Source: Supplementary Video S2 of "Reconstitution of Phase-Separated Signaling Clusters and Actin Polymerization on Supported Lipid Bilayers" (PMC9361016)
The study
The authors describe how to rebuild membrane-associated signalling clusters from purified proteins on a fluid supported lipid bilayer on glass, and how to follow actin there by microscopy. There are no cells. The His8-tagged intracellular part of nephrin (2.5 nM, unlabelled) is attached to nickel lipids; the adaptors Nck (500 nM, 15% Alexa488) and N-WASP (250 nM) are added to form clusters.

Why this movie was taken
Pre-formed clusters receive rabbit muscle actin (1 µM, 5% Alexa647), Arp2/3 complex (3 nM), ATP, MgCl2 and EGTA; no capping protein is listed. The exact delay between addition and the first frame is not stated. Left: NCK-488, marking clusters. Middle: actin-647; both monomeric and filamentous actin give signal. Right: merge, Nck green, actin magenta. TIRF imaging, penetration depth 200 nm, so only material near the bilayer is seen. 121 frames, about 5 s apart; the printed clock runs from 0 to 600 s. Scale bar 10 µm.

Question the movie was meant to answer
How do the actin and Nck signals behave over time, in intensity, location and shape, after the actin mixture is added?

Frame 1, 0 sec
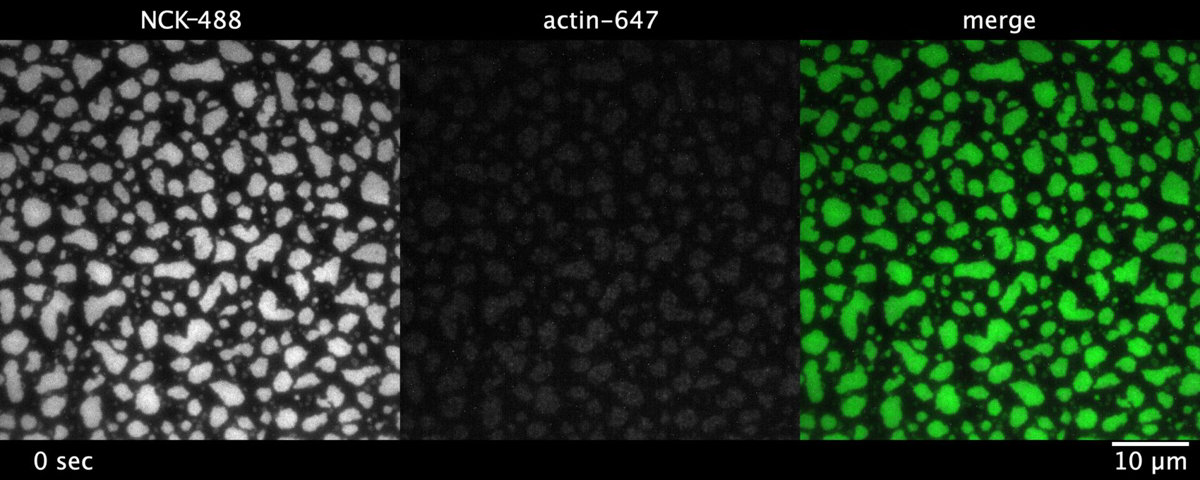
This is a minimal, cell-free version of the signalling layer that links a membrane receptor to actin. From other work, phosphotyrosines on the nephrin tail bind Nck's SH2 domain, while Nck's three SH3 domains bind proline-rich motifs in N-WASP. Because these contacts are multivalent, the proteins crosslink and condense into fluid, two-dimensional clusters on the bilayer. N-WASP's VCA region binds actin monomers and activates Arp2/3, which nucleates branches from existing filaments. The experiment asks where actin assembles once supplied, and whether the growing network in turn changes the clusters.

At the start, the scaffold is fully condensed and actin assembly has barely begun, if at all. Nck is concentrated in dense, micrometre-scale domains with little between them except small puncta. Many domains are rounded, but others are elongated or bent, probably from fusions that have not relaxed into circles. Actin is very faint yet already slightly enriched over the same domains, with no resolvable filaments. The simplest guess is monomers held by N-WASP's VCA region, though short early filaments would look the same, and some Nck fluorescence leaking into the actin channel could contribute. With no capping protein listed, filaments that do form should be free to keep elongating.

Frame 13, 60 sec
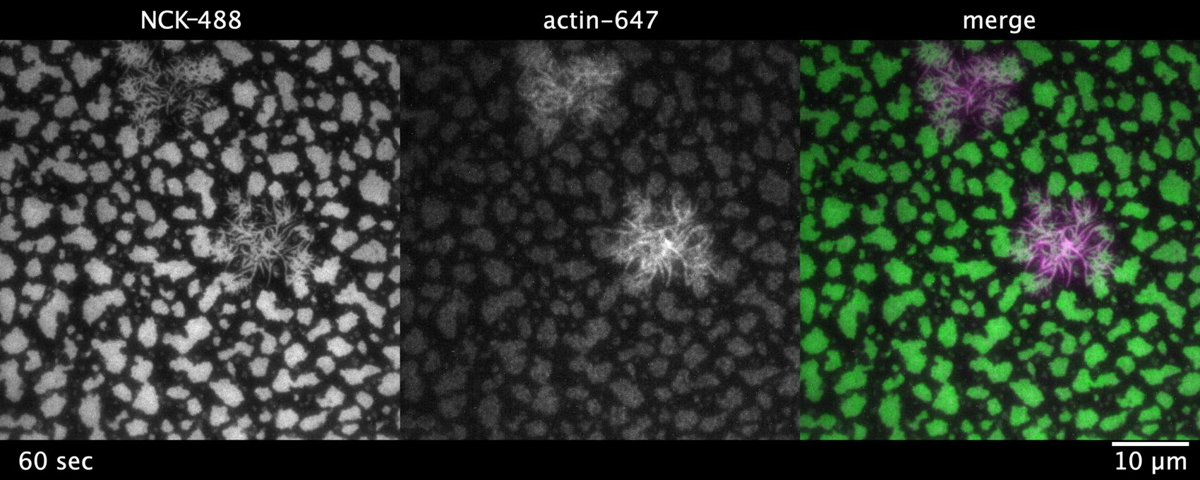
Branched actin assembly has taken off explosively, but at only two sites. Over the first 30 s actin roughly doubles on all the clusters, fastest at the start, while Nck dims slightly. This argues against Nck bleed-through and fits monomers binding N-WASP, although unresolved short filaments remain possible; the signal between clusters rises in proportion, so the added actin is probably still arriving by mixing. Two small filament tufts are visible by 30 s and expand into asters, the central one about 15 µm wide by 60 s. The rarity and suddenness suggest autocatalysis: Arp2/3 needs a mother filament, so each rare first filament seeds many branches. In an earlier reconstitution the lag before assembly was likewise random from cluster to cluster (PMC4238058).

The central aster's edge advances at almost 0.2 µm/s, several times faster than expected for barbed ends in 1 µM actin. Enriched local actin, outward pushing of filaments, or a network settling into the TIRF layer could explain this.

Actin also remodels the scaffold: within the asters, Nck domains give way to fibres that follow the filaments, with Nck low relative to actin at the centres. Nck and N-WASP condensates bind and wet filaments in other work (PMC6624021), so they are probably drawn along them. Distant clusters remain compact, though many now have more jagged outlines.

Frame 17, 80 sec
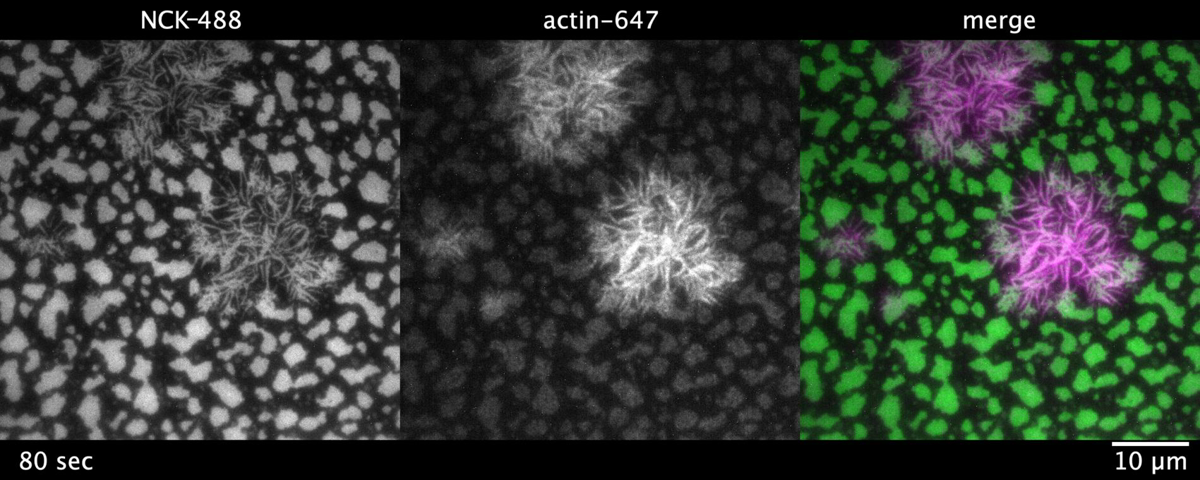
The two networks keep spreading at nearly the same speed while new ones ignite elsewhere, so starting a network is rare but still ongoing. The central aster widens from about 15 to 20 µm, its edge still advancing at roughly 0.15 µm/s. A third focus becomes visible near 70 s, well away from both asters, and a fainter fourth follows nearby by 80 s. Their separation favours independent first filaments over direct spread from the existing fronts, though drifting filament fragments could also seed them.

At the rims, actin invades neighbouring clusters, whose mixed Nck-actin lobes then become fibrous. This suggests that incoming filaments serve as mother filaments where N-WASP is already concentrated. The third focus repeats the change, its Nck becoming spiky as actin rises.

Inside the central aster, actin brightens into thick, curved strands, and one near the centre bends into a hook. Probably Nck–N-WASP assemblies bundle filaments, and growth against surrounding network buckles them. Nck stays dimmer along fibres than in intact clusters, consistent with scaffold being spread thinner.

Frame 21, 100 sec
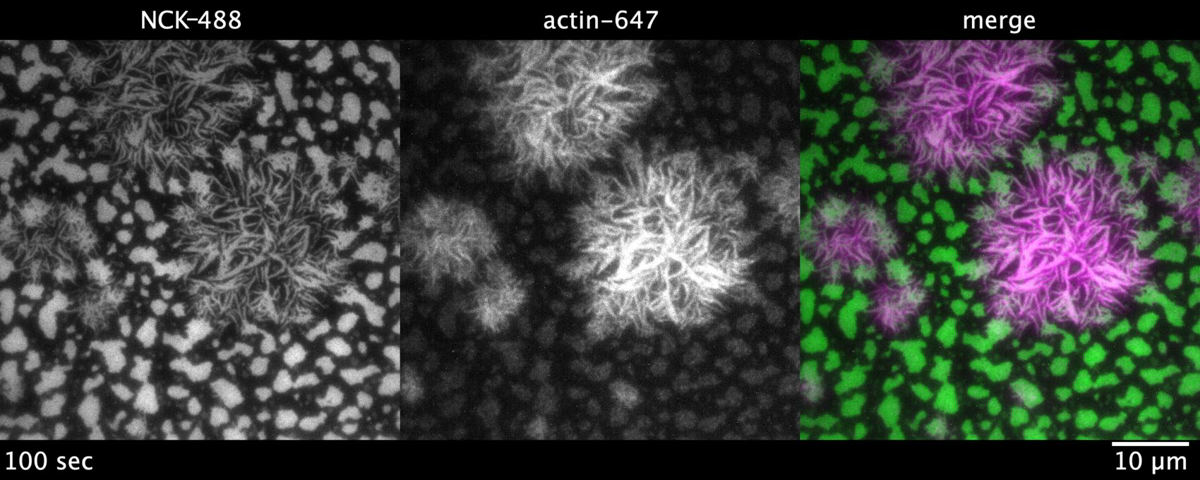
Actin assembly is now starting at more sites while the established networks keep growing. The third and fourth foci have become dense asters, about 12 and 7 µm across. Near the right edge another network emerges, and by 95-100 s at least three distant clusters brighten in actin. These newest sites are still roughly one cluster in size, suggesting that a first filament triggers branching within its local N-WASP pool before the network spreads outward. More frequent ignition could reflect continuing spontaneous nucleation or seeding by drifting fragments.

The central aster reaches about 23 µm, its edge slowing to roughly 0.1 µm/s. Local actin depletion is possible, though its interior still brightens. The hook near its centre barely moves as surrounding strands thicken, so the core is probably reinforced in place rather than sliding outward; pushing nearer the rim remains possible.

The two large asters have almost closed the gap between them. At each new aster, Nck again turns from compact domains into fine fibres, so scaffold remodelling consistently accompanies local actin assembly.

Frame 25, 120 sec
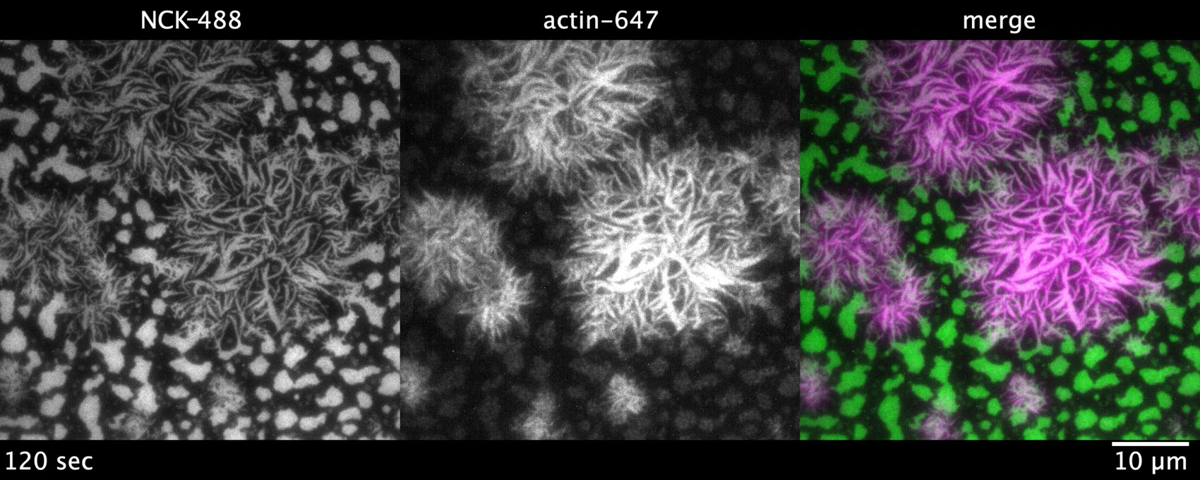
The actin networks now mature as much as they spread. The central aster reaches about 26 µm, but most of its edge has slowed to about 0.05-0.1 µm/s. Its hazy rim sharpens into distinct curved strands with dark gaps between them, and a loop-like opening forms at its lower edge. Nck marks the same strands, so filaments and scaffold are probably bundling together, although strands settling closer to the bilayer would also look sharper.

Meanwhile, actin over clusters the networks have not reached dims, while their Nck stays compact and bright. This suggests that the growing networks are drawing down free monomer, strengthening the depletion explanation for the slower edge; photobleaching could contribute.

Ignition nevertheless continues. The small foci below become bristly in both actin and Nck, and one cluster just beyond the central aster's lower edge brightens progressively, perhaps seeded by a nearby filament. The third and fourth asters now abut, and the two large asters' fringes nearly meet, leaving less intact scaffold between them.

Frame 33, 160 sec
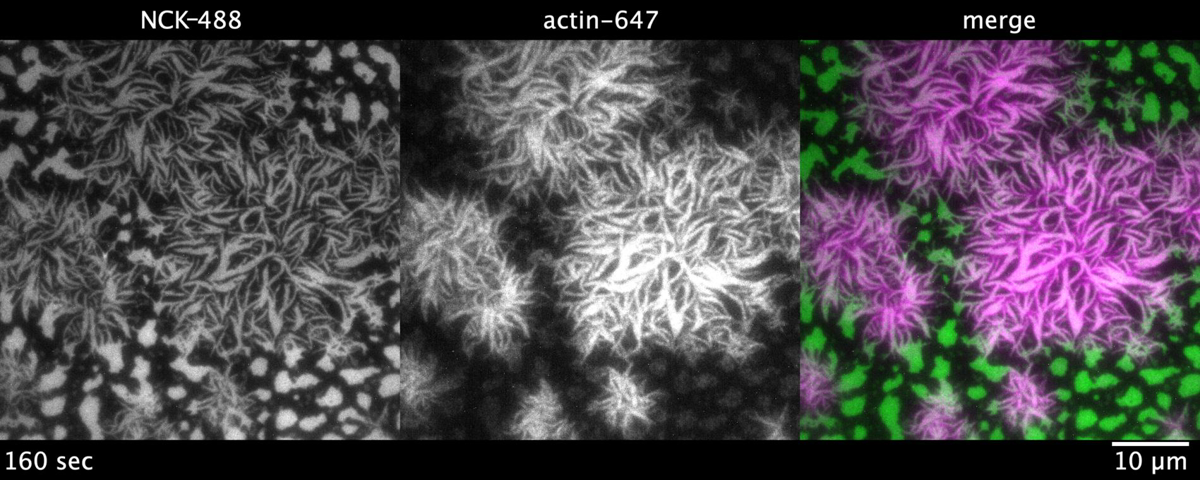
The system is shifting further from outward spread to reorganising the networks it already has. The central aster's free edges gain only about 1-2 µm in 40 s, under roughly 0.05 µm/s, while the thick strands near its core keep their layout. In the left-hand asters, hazy actin resolves into separate curved strands that Nck also follows. The loop at the central aster's lower edge stays about 2 µm wide, tightening only near its top, while the strands along its sides thicken and an arc closes its base. Local growth and bundling, perhaps bridged by Nck-N-WASP, fit this better than its sides being pulled together.

New networks still start, but they stay sparse. A cluster to the upper right becomes a faint actin star from about 140 s, and clusters in the gap beside the central aster turn spiky. The older focus below is much brighter and extends clear spikes. Actin over unreached clusters has stopped dimming but stays low, so late sites probably find little free monomer, which fits depletion better than any loss of nucleating ability, though smaller local N-WASP pools could contribute.

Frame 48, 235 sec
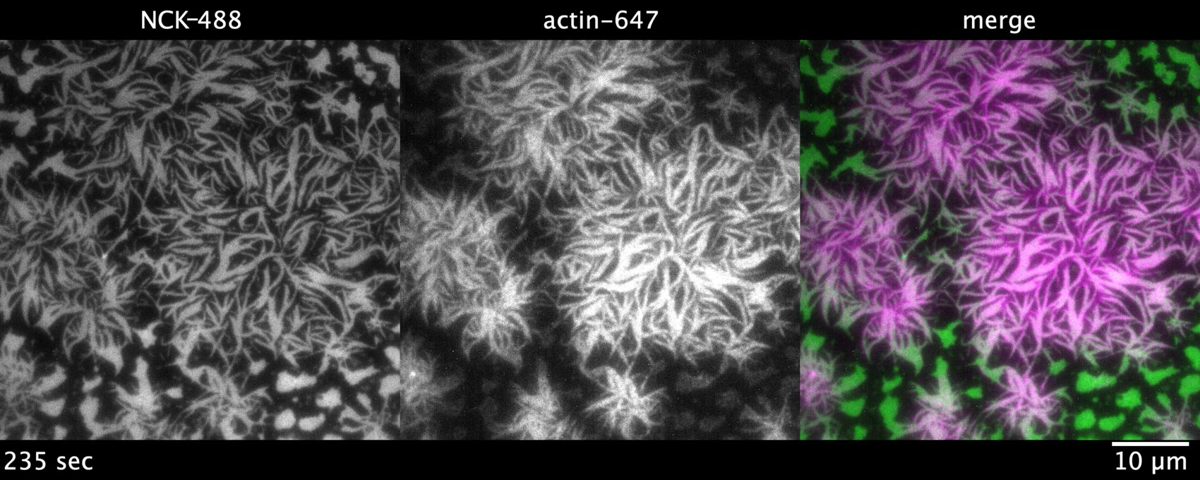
The actin networks have almost stopped spreading and now mainly coarsen, while actin begins returning to scaffold they never reached. Over 75 s, most of the central aster's free edge gains at most about a micrometre, and its core strands keep their layout. Actin in the core falls by roughly 7%, the haze between strands fading more than the strands. Loose filaments joining bundles would do this, though photobleaching could contribute and the brightest strands are clipped by the display. Nck now marks broader, more distinct strands, so scaffold probably continues to gather along filaments and bundle them.

Some local growth persists: the focus below the central aster lengthens its spikes, and thin strands now span the gap to the aster's lower edge. In the narrow gap beside the left-hand asters, the last compact clusters are drawn into spiky threads.

The remaining compact clusters are still much poorer in actin than the asters, but their earlier dimming reverses: actin on them rises by about a third. Bleaching cannot raise the signal, so the earlier depletion was probably local or temporary rather than complete. These clusters also become fewer, larger and more angular, especially along the bottom, as fluid scaffold fuses. In the study's other movie, nephrin-Nck clusters shown without labelled actin fuse and stay irregular for about 20 min, so angular outlines alone need not mean filaments.

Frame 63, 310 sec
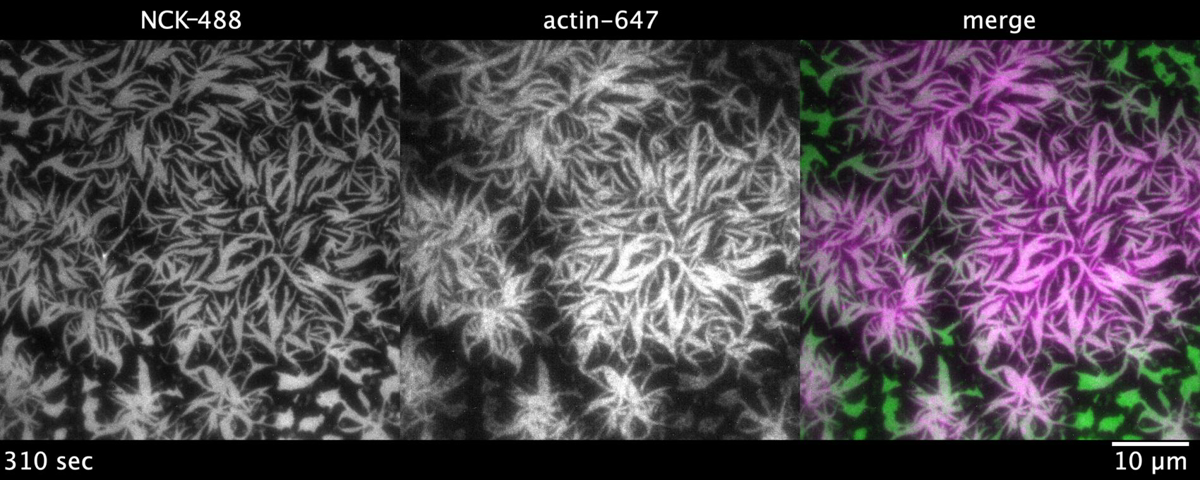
The large actin networks are now nearly locked in place, while scaffold outside them keeps moving and gaining actin. Over 75 s the central aster's edge and its hooked core strands hardly shift, and its actin falls by about 8%. On the outlying Nck domains, by contrast, actin rises by roughly 25-40%. Total actin near the bilayer is therefore almost flat, but its distribution is not: slow assembly probably continues at the periphery, supplied by solution or by subunits released from older filaments, while bleaching or loss from the TIRF layer dims the cores.

The Nck strands become somewhat broader and more sharply separated without a new layout, which fits scaffold and filaments continuing to gather into existing bundles.

The clearest shape changes are in clusters outside the large networks. Just below the central aster, a small compact cluster grows three arms and thins into a three-armed thread by about 300 s, with actin along the arms. Clusters at the lower right and upper right join into larger, pointed or bridged domains rather than rounding up. Slow relaxation could keep such fusions irregular without any filaments, but drawing a cluster into thin, actin-lined arms needs something to pull or guide it. No motor is listed, so wetting along filaments or filament bundling probably supplies the force.

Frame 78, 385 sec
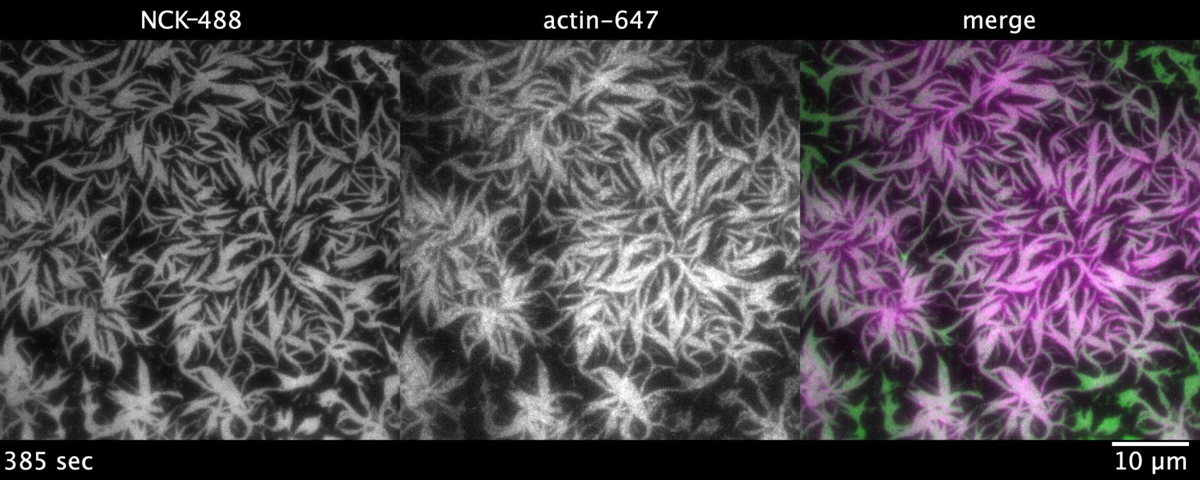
The large actin networks stay locked while the last compact scaffold is converted into fibres and fills with actin. The central aster's edge and hooked core hold their layout for another 75 s, and its actin dims by about a further 9%. Photobleaching, slow filament loss or actin leaving the TIRF layer could explain the dimming.

Outside the asters, scaffold remodelling continues. Just beyond the central aster's lower edge, a broad Nck domain thins into a tapered strand that joins neighbouring threads, with actin along it. The lower-right clusters, blocky at 310 s, gradually shrink, grow points and become small stars, while those at the upper right and left edges also thin. Their Nck dims towards the level of the network strands, as expected if scaffold flows out along filaments, though bleaching may add to this.

Actin on these domains meanwhile rises by about a quarter to a third, so the reshaping accompanies slow local assembly rather than happening on scaffold that stays actin-poor. In an earlier reconstitution, too, hair-like projections grew from the clusters soon after actin appeared on them and merged into stars (PMC4238058). Actin here is still sparser than in the asters, so dense branched actin is probably not required to reshape fluid scaffold.

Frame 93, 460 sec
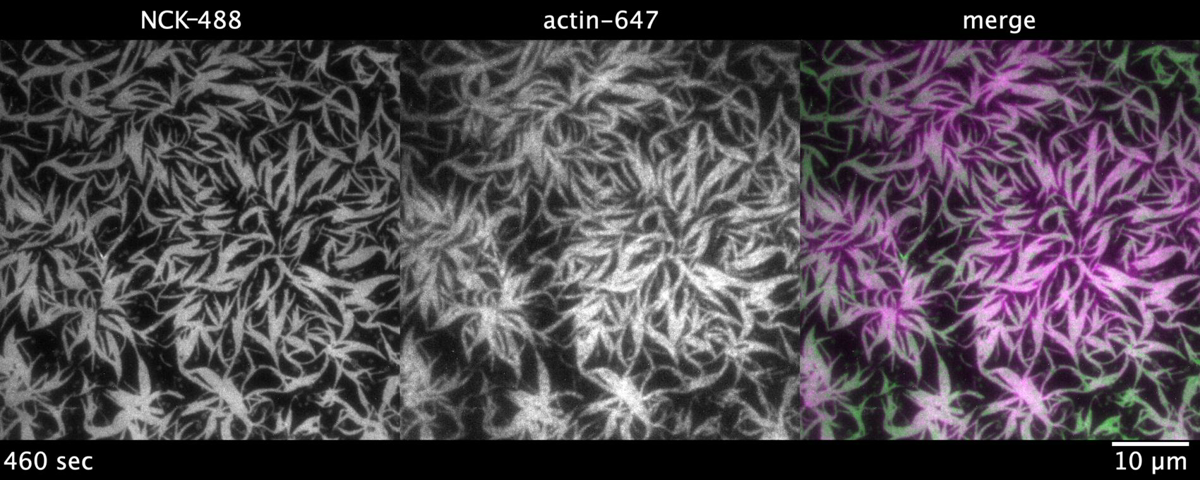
The large actin networks remain arrested, and the scaffold outside them is close to fully remodelled. Over another 75 s the central aster keeps its edge, hooked core and main strands, and its actin dims by about 7%. Its bundles look crisper at the end, but focus wavers over this interval, so that alone does not show tighter bundling.

The steady change is again outside. The remaining blocky Nck clusters at the lower right narrow into small stars and thin curved threads, some linked to neighbours, and clusters at the upper right and left edge thin similarly. Scaffold probably keeps wetting filaments and draining along them, although some Nck could also leave for solution. Regional actin there rises by a further 13-20%, and it now follows the Nck threads closely, so filaments very probably line the structures that are being drawn out.

In the broad Nck domain at the lower left, small Nck-poor spots persist beside strong actin signal, clearest when focus is sharp. Filaments may locally exclude or thin the scaffold there, but the spots show no clear change that would mark fresh rearrangement.

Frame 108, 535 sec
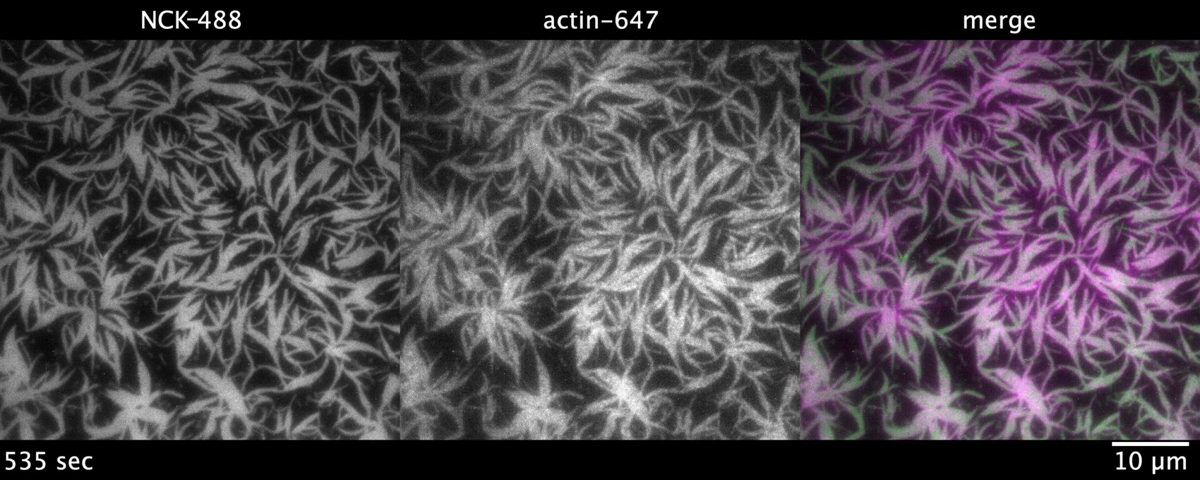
The system is approaching a steady end state: the actin architecture is fixed, and both proteins are evening out across the field. Over 75 s the central aster keeps its edge, hooked core and main strands. Actin dims by about 7% in its core without any loss of strands, while the outlying threads still gain roughly 7-15%. Photobleaching or slow loss of labelled actin fits the dimming better than large-scale disassembly, and the opposite trend outside implies that some assembly continues there.

Nck changes most where it was still concentrated. The small stars at the lower right open into thinner, dimmer curved threads, and the upper-right remnants thin into arcs around an open ring. Nck is now more even across the field, and these outlying threads stand out less from the actin-rich networks. Bleaching alone should dim all Nck by a similar fraction, so this levelling points to scaffold draining along filaments, with some Nck perhaps leaving for solution. Focus drifts midway, so the softer strands are not evidence of loosening bundles.

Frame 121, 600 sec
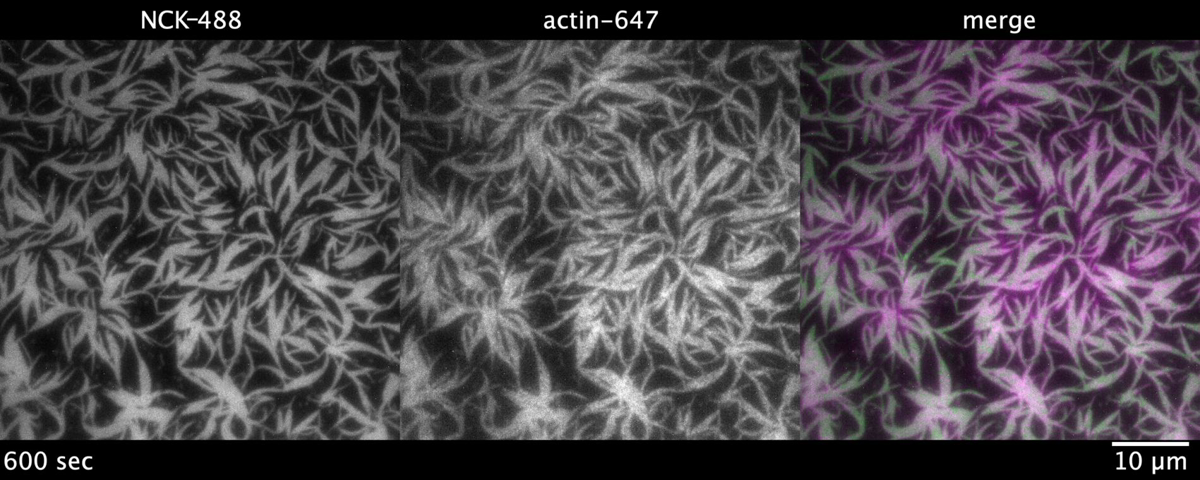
The system has reached a near-steady end state: over the last 65 s neither the actin networks nor the scaffold visibly reorganises. The central aster keeps its edge, hooked core and main strands, and even the thin Nck threads at the lower right, the last to change, now largely hold their shape. Actin on the outlying threads gains only a few per cent more. Sharpness and brightness waver with focus, so the softer, dimmer final strands do not show disassembly. With no cofilin or other disassembly factor listed, filaments should persist, although slow subunit exchange would be invisible here.

The early imbalance is much reduced but not gone. Outlying threads are still somewhat richer in Nck relative to actin, yet actin on them is now about three times its minimum near 140 s and follows them closely. Hazy actin with little Nck still fills gaps around the aster cores, perhaps filaments lying slightly above the bilayer. Actin thus remains densest where assembly ignited first, but slow later assembly has partly caught up, while Nck has spread more evenly. Overall, clusters across the field have been remodelled from compact domains into tapered strands following the filaments.

